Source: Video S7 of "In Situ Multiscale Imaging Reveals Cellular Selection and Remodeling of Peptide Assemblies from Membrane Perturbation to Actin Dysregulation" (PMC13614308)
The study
The authors treat Saos-2 human osteosarcoma cells with NBD-L4pY, a synthetic self-assembling phosphopeptide that phosphatases can dephosphorylate. They image where the peptide goes and what it does to cells. Earlier work had shown that it kills osteosarcoma cells.

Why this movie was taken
It is part of the live-cell analysis of the cytoskeleton. Red is taken to be the microtubule label (the dye is not named in the text available). Yellow-green is taken to be the fluorescence of the peptide's NBD group, which is sensitive to aggregation. In the paper's related live imaging the peptide stayed in the medium without washing, giving diffuse signal outside cells. The concentration is not stated for this movie; 400 µM is the usual treatment. Single merged panel, 61 frames, printed clock 0.0 to 30.0 min, so about 0.5 min per frame if evenly spaced. Scale bar 10 µm.

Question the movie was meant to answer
During exposure to the peptide, does the microtubule network change in organisation or movement, and where does the peptide signal appear over time?

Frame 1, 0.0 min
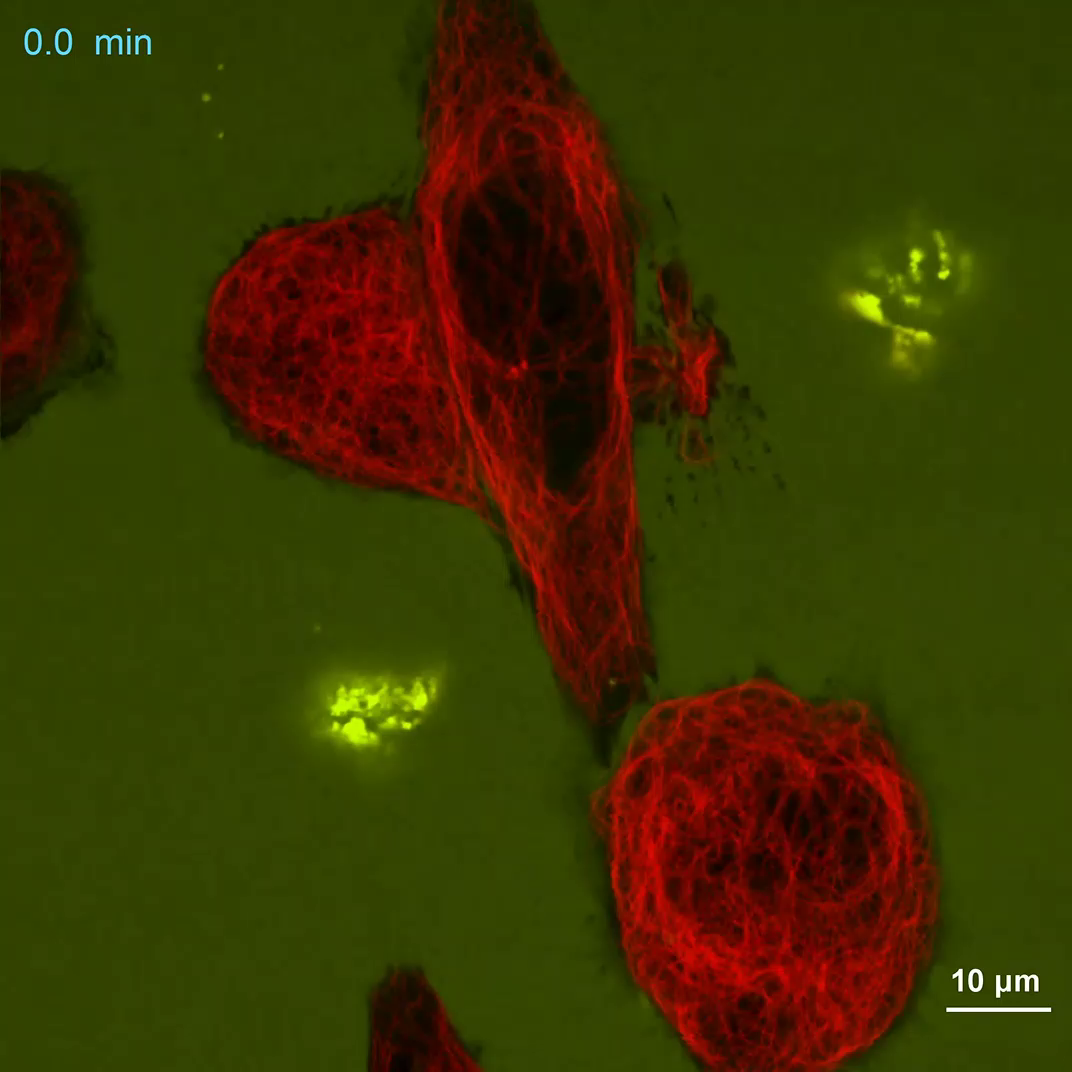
These Saos-2 cells still hold an intact, densely polymerised microtubule network, and the peptide is almost entirely outside them. Microtubules are tubulin polymers that normally grow and shrink within minutes, giving the cell tracks for organelle transport and helping to maintain its shape. In the elongated cell they run as long bundles past a dark, microtubule-poor nucleus, and a bright pair of dots beside it is probably the centrosome. The neighbour on its flank carries a fine mesh, and the large rounded cell has curved filaments following its margin, so organisation already differs between cells at the start.

Saos-2 cells are known to carry abundant alkaline phosphatase on their surface. Removing the peptide's phosphate would take away charge and favour self-assembly, and NBD typically brightens in such assemblies. Here NBD signal fills the medium diffusely while the cell bodies exclude it, which also reveals thin unlabelled fringes, probably retraction fibres or filopodia. Two bright clumps lie away from the intact cells; they could be peptide aggregates or peptide-laden debris. A ragged, microtubule-containing protrusion or fragment sits beside the elongated cell.

The test is whether peptide enters or gathers on cells, and whether microtubules then lose order or motion. How long exposure preceded this frame is not stated.

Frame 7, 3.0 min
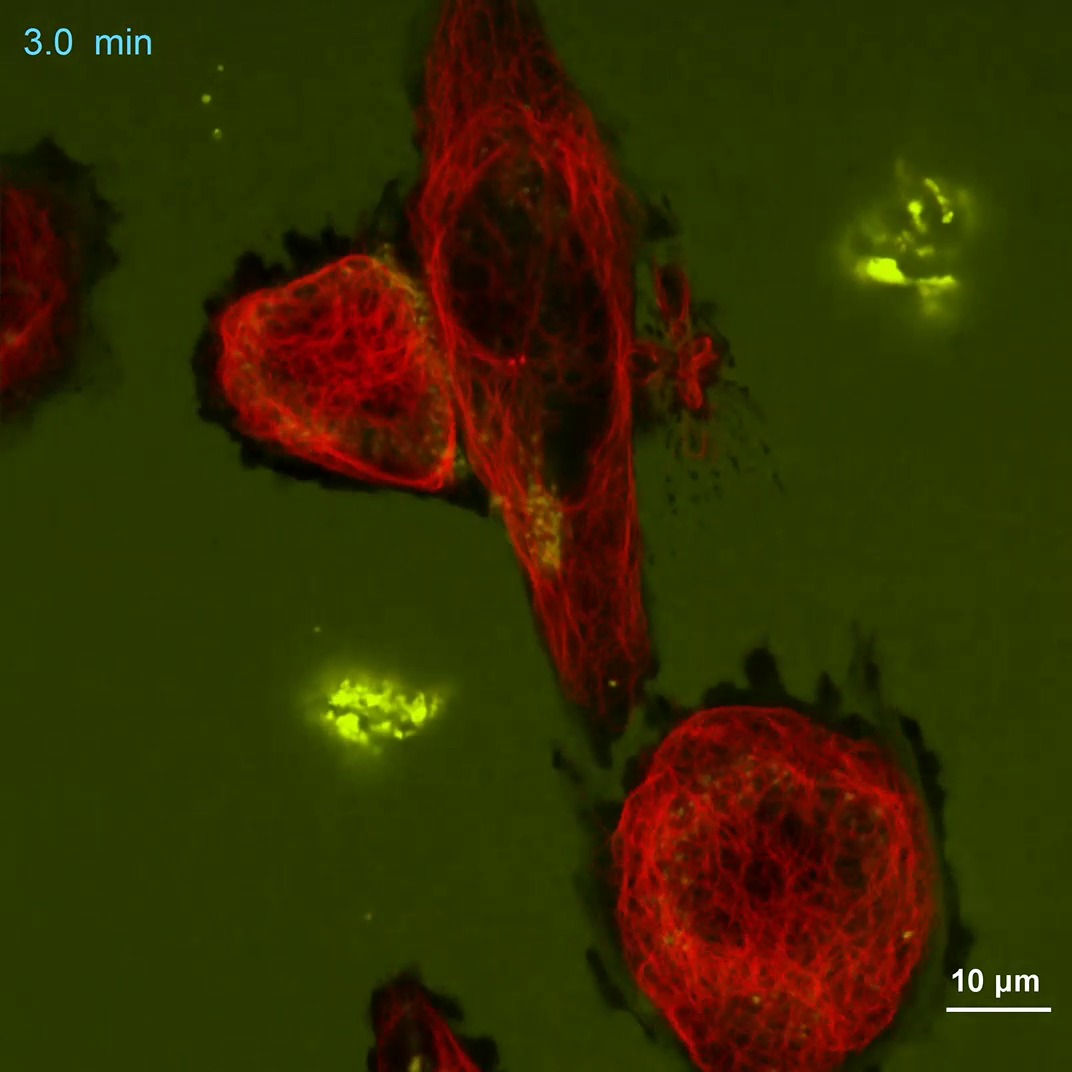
The cells are now accumulating peptide, and their microtubules are pulling back from the edge while remaining polymerised. A fifth cell, of which only a tapered tip lies in the field, is among the first: a compact NBD patch shows inside it from about 0.5 min. In the elongated cell, a faint NBD haze appears by about 1 min beyond the dark central region and resolves into a cluster of puncta by 2 to 3 min. Its neighbour gains NBD granules around its periphery, and the rounded cell gains scattered dots. Such discrete spots suggest peptide concentrating or assembling in membrane compartments, perhaps endosomes or Golgi; the elongated cell's cluster lies well away from its probable centrosome. NBD in the medium falls by nearly a fifth meanwhile, too much to be explained by the little seen inside cells, so a focus shift toward the substrate or loss to surfaces is likelier.

The neighbour changes most: its microtubules draw inward and gather into a marginal band, leaving a widening microtubule-free rim that still excludes peptide. That could reflect contraction of the microtubule-rich body, with actin-rich edge left behind or ruffling. Similar dark lobes around the rounded cell reach beyond its earlier outline, suggesting protrusion, though the same focus shift could contribute. Long bundles and the paired dots persist in the elongated cell, so peptide entry has not caused wholesale depolymerisation.

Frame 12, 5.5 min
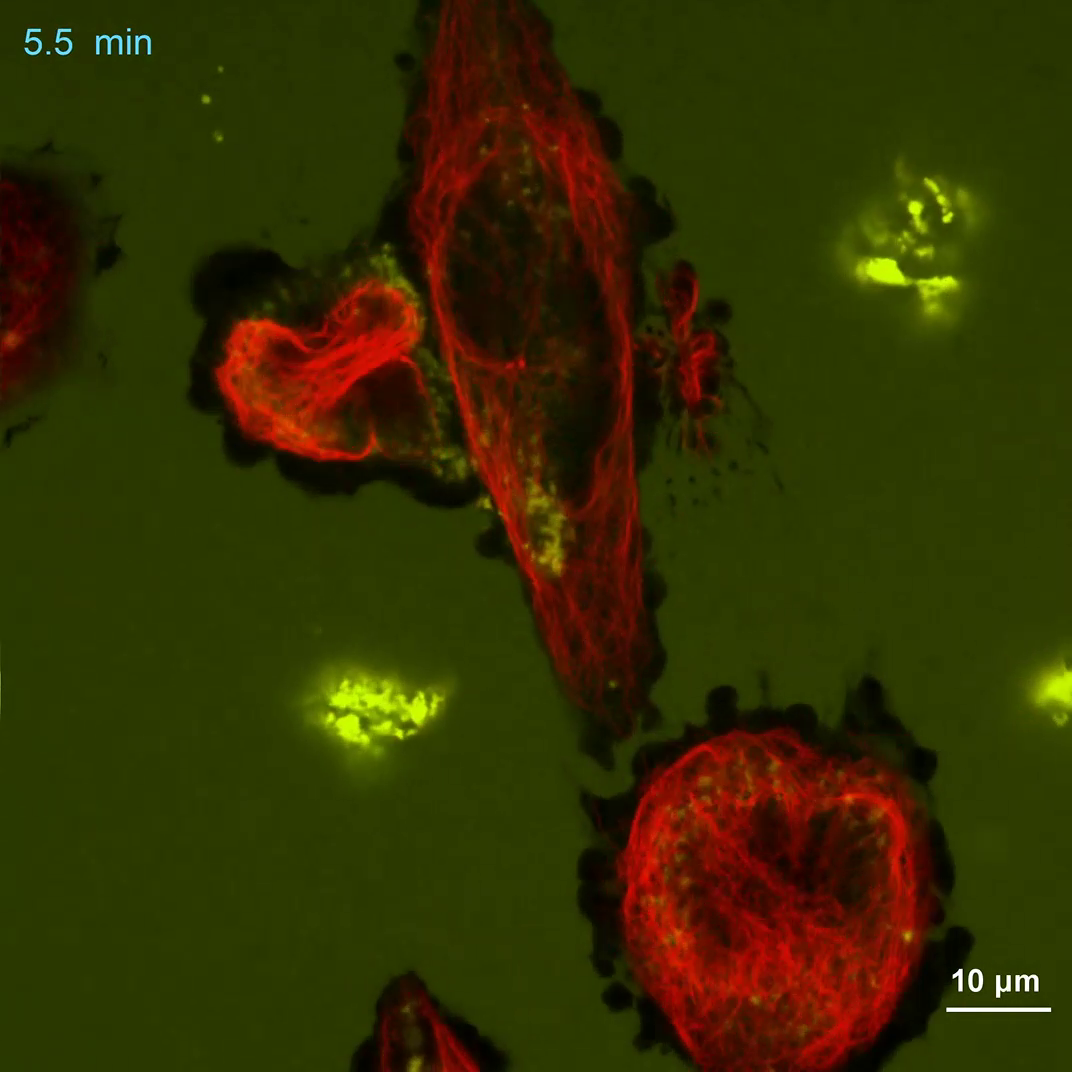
The cells are now blebbing, and the neighbour's microtubule array is collapsing inside it. Smooth, rounded lobes multiply around the rounded cell and along the elongated cell, which makes blebs a better reading of the earlier dark lobes than ruffles. In other cells, blebs form where membrane detaches from the actin cortex and internal pressure pushes it out. These lack microtubules and still exclude NBD, so their membrane has probably not been grossly breached.

In the neighbour, the array folds inward from about 4 min into thick, curved bundles. Its marginal band kinks by 5 min, and by 5.5 min the stretch facing the elongated cell has largely faded, through breakage, local depolymerisation or loss of focus. Buckling of surviving polymer suggests cortical contraction or lost anchorage. NBD granules are left outside the bundles. The rounded cell's filaments follow, parting around dark spaces as its margin indents. The elongated cell gains more NBD signal yet keeps its long bundles, so peptide accumulation alone does not predict collapse.

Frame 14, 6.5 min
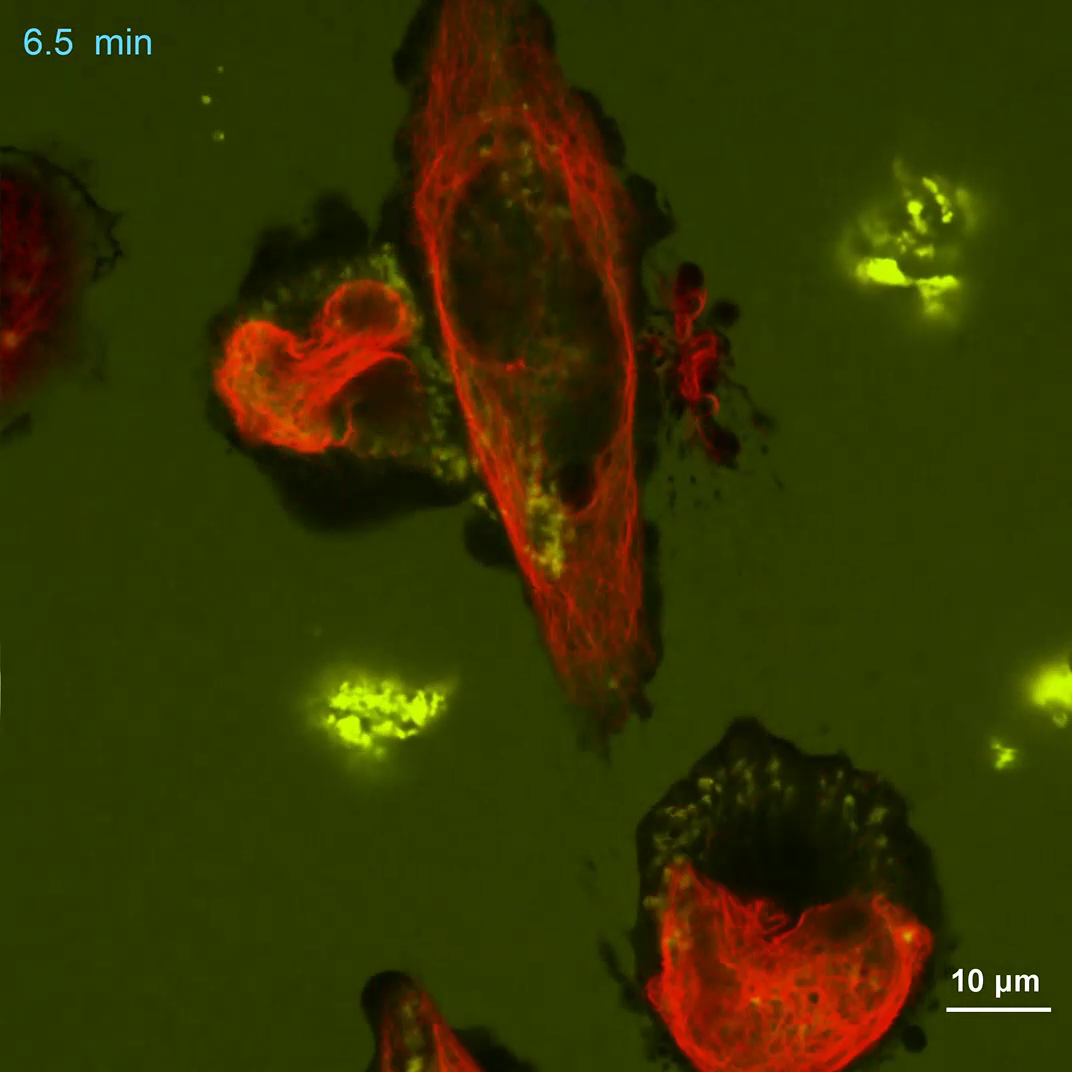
The rounded cell's microtubule array is now collapsing as a unit, and diffuse peptide is starting to enter the cells in the same minute. The array withdraws roughly 15 µm from the side facing the elongated cell, about 10 µm of it in the last half minute, first flattening into a band and then crumpling into a notched edge. Microtubule shrinkage can be that fast, but the folded front and the dense filaments behind it favour bulk displacement, perhaps by a contracting actomyosin cortex that has torn from the membrane. In Saos-2 cells given a related phosphatase-activated peptide, calcium rose within a minute, and cells contracted as their microtubule network collapsed (PMC13067268). Neither calcium nor actin is reported here, so contraction remains a guess.

The cell's outer boundary retreats far less, and its separate blebs merge into a broad microtubule-free zone. NBD puncta stay behind there, ringing a smooth dark disc that may be the nucleus, so these compartments are not dragged with the array. The zone remains well below the medium, but haze rises within the compacted array, the neighbour's array and the elongated cell, to half or more of the medium's brightness by 6.5 min. The plasma membranes are therefore probably beginning to leak, rather than being wide open.

The neighbour repeats this pattern: its array compacts and curls at one end while a wide lobe swells beside it. The elongated cell still blebs but keeps its long bundles, although a small dark rounded space, possibly a vacuole, now indents its network.

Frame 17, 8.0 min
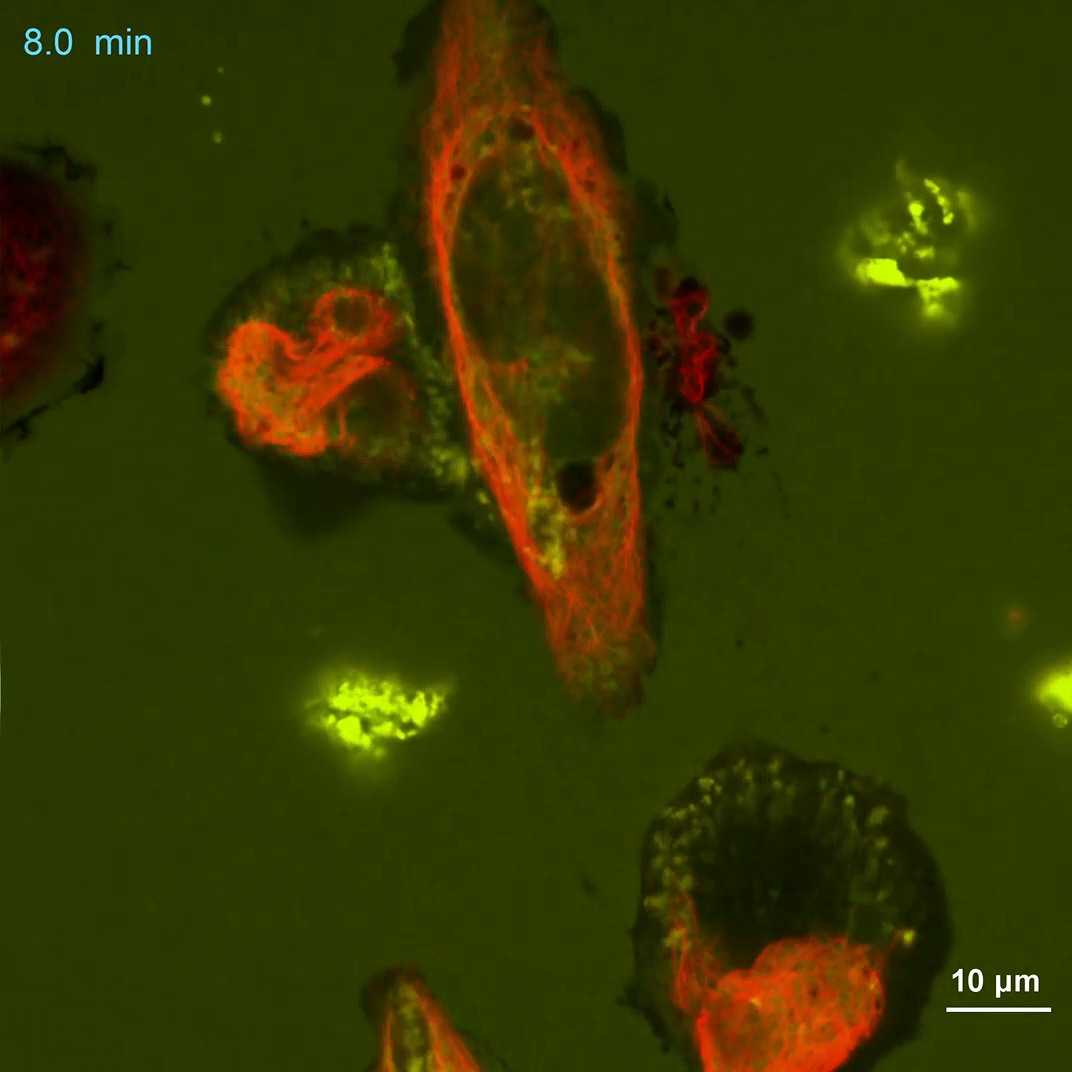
The loss of the cells' barrier to the peptide is now obvious. Diffuse NBD signal, already rising at 6.5 min, climbs through the elongated cell, including its nuclear region, to nearly the level of the medium, and through the neighbour's compacted array to match it, while the medium hardly changes. The fifth cell's tip leads, passing the medium at about 7 to 7.5 min while its microtubules persist. The neighbour's wide lobe, still dark at 7 min, and many blebs lighten toward the medium by 8 min, so they are probably filling with peptide, though some may be retracting or leaving focus. A leaky plasma membrane would explain this spread better than endocytosis, which should add puncta; NBD binding to internal membranes could contribute. The elongated cell's round vacuole stays dark, so its own membrane still excludes peptide.

The rounded cell's array withdraws about 4 µm further, mostly by 7.5 min, then slows. Its crumpled front becomes a smooth, compact mass, but one strand still reaches the flank, as if anchored there. The NBD puncta hold position. The compact mass brightens as fast as the elongated cell, whereas the microtubule-free zone lightens only slightly. The rounded cell is therefore leaking too, and peptide probably shows most where there is material to bind. The elongated cell's long bundles survive despite the influx.

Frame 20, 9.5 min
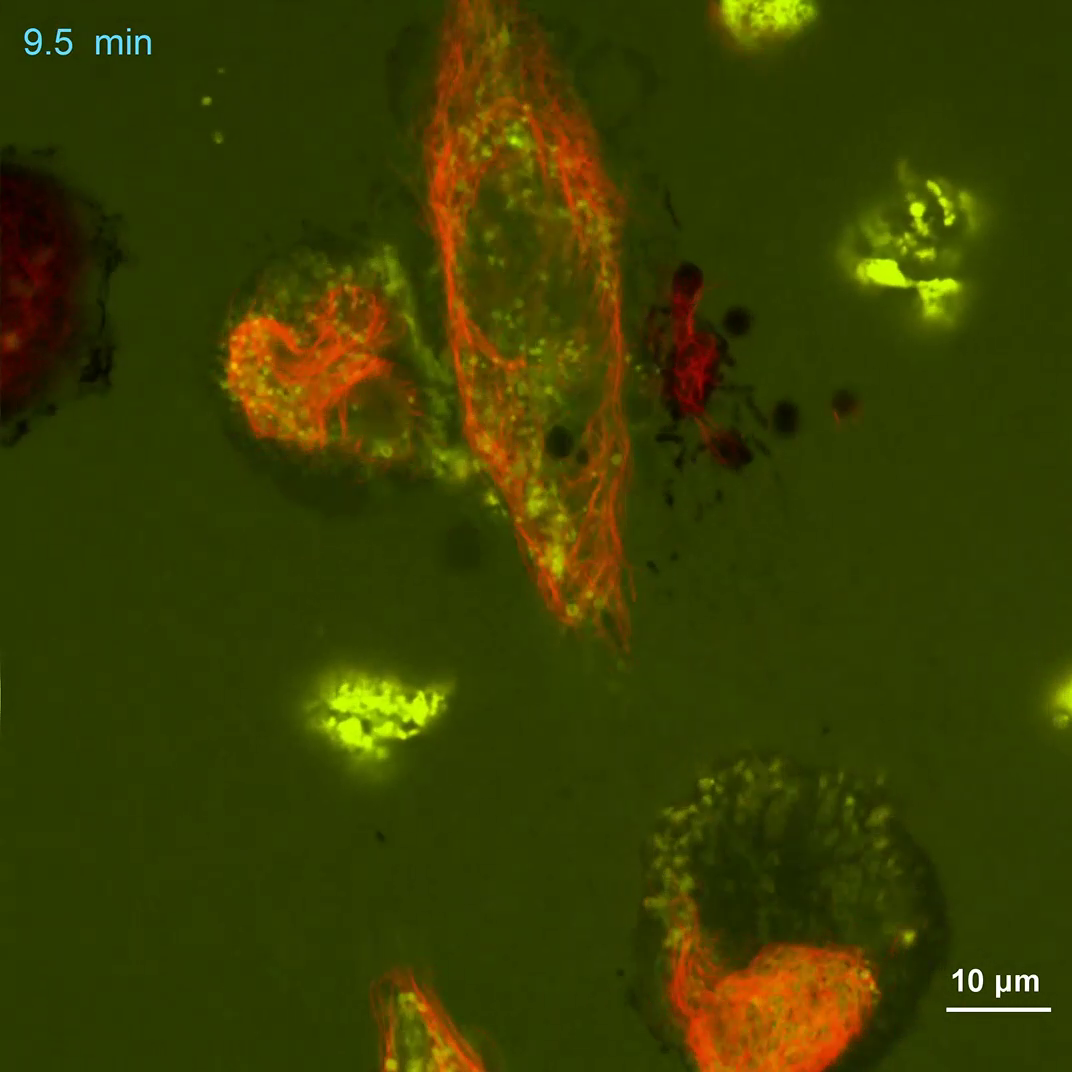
The peptide's entry is becoming general, and it is now gathering on structures inside the cells. The elongated cell's blebs and rim fade almost to the brightness of the medium, the neighbour's lobe nearly disappears, and the rounded cell's dark zone lightens, all of which strengthens the case for membrane leakage. NBD in the elongated cell's nuclear region and the rounded cell's compact mass now exceeds the medium, so peptide is binding or brightening inside rather than only equilibrating. The cell at the edge of the field and the ragged fragment still exclude NBD, so their barriers probably hold.

From about 8.5 min, NBD puncta multiply through the neighbour's array and then across the elongated cell, even over its nuclear region, nearly doubling there by 9 min. A few look ring-shaped, suggesting peptide coating or assembling on organelle membranes once it reaches the cytosol. Some may have come into focus as the cell deflates.

The elongated cell's microtubules now change too: its tapered end retracts and its flank bundles fray, yet many filaments survive. Its large dark vacuole shrinks abruptly at 9 min but shows more widely again at 9.5 min, so a change in height explains this better than collapse, and the vacuole still excludes peptide. The rounded cell's array barely moves, its collapse largely over.

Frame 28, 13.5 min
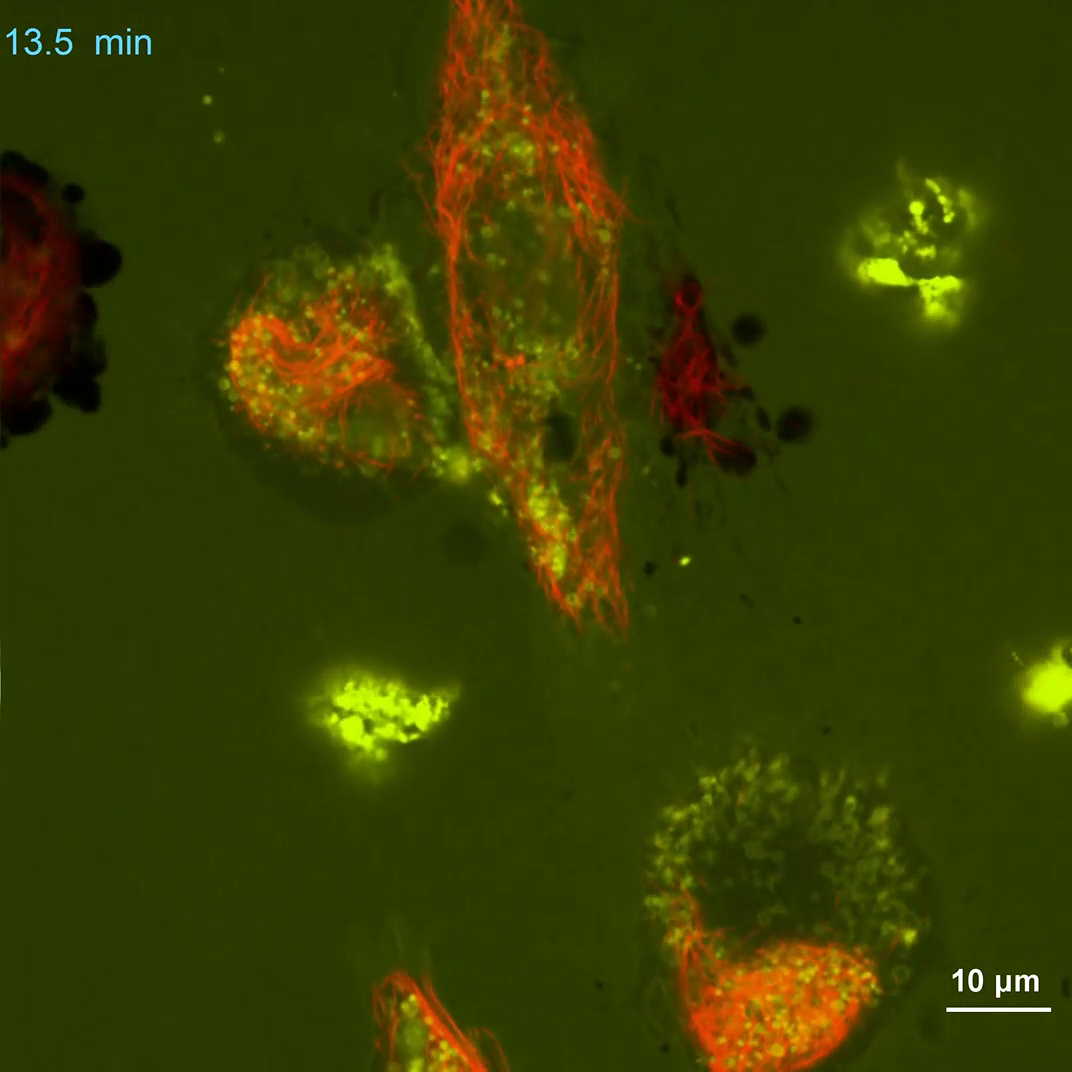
The cells are at different stages of the same injury: the elongated cell and neighbour have largely finished loading peptide, the rounded cell is still loading, and the cell at the edge of the field is only now blebbing. Its fringe gives way to dark, rounded blebs by about 12 min, and these enlarge by 13.5 min. They exclude NBD, as the other cells' blebs did at first, supporting the order of blebbing before leakage, the order also reported for a related peptide in Saos-2 cells (PMC13067268).

In the rounded cell, the outer rim matches the medium by about 11 min, and NBD spreads along granular and short, worm-like structures. They stay in place, suggesting peptide binding to stranded organelles, perhaps mitochondria or ER, rather than active transport. Its compact microtubule array hardly moves but gains a burst of puncta and small rings between 9.5 and 11 min. In the elongated cell and neighbour, diffuse NBD is level from about 10 min and puncta increase little.

The elongated cell's long bundles loosen into shorter, wavier filaments, and the neighbour's thick curls fray. Lost tension or crosslinking, with partial depolymerisation, could explain this. Many filaments nevertheless persist minutes after peptide entry, so leakage does not rapidly dissolve the network.

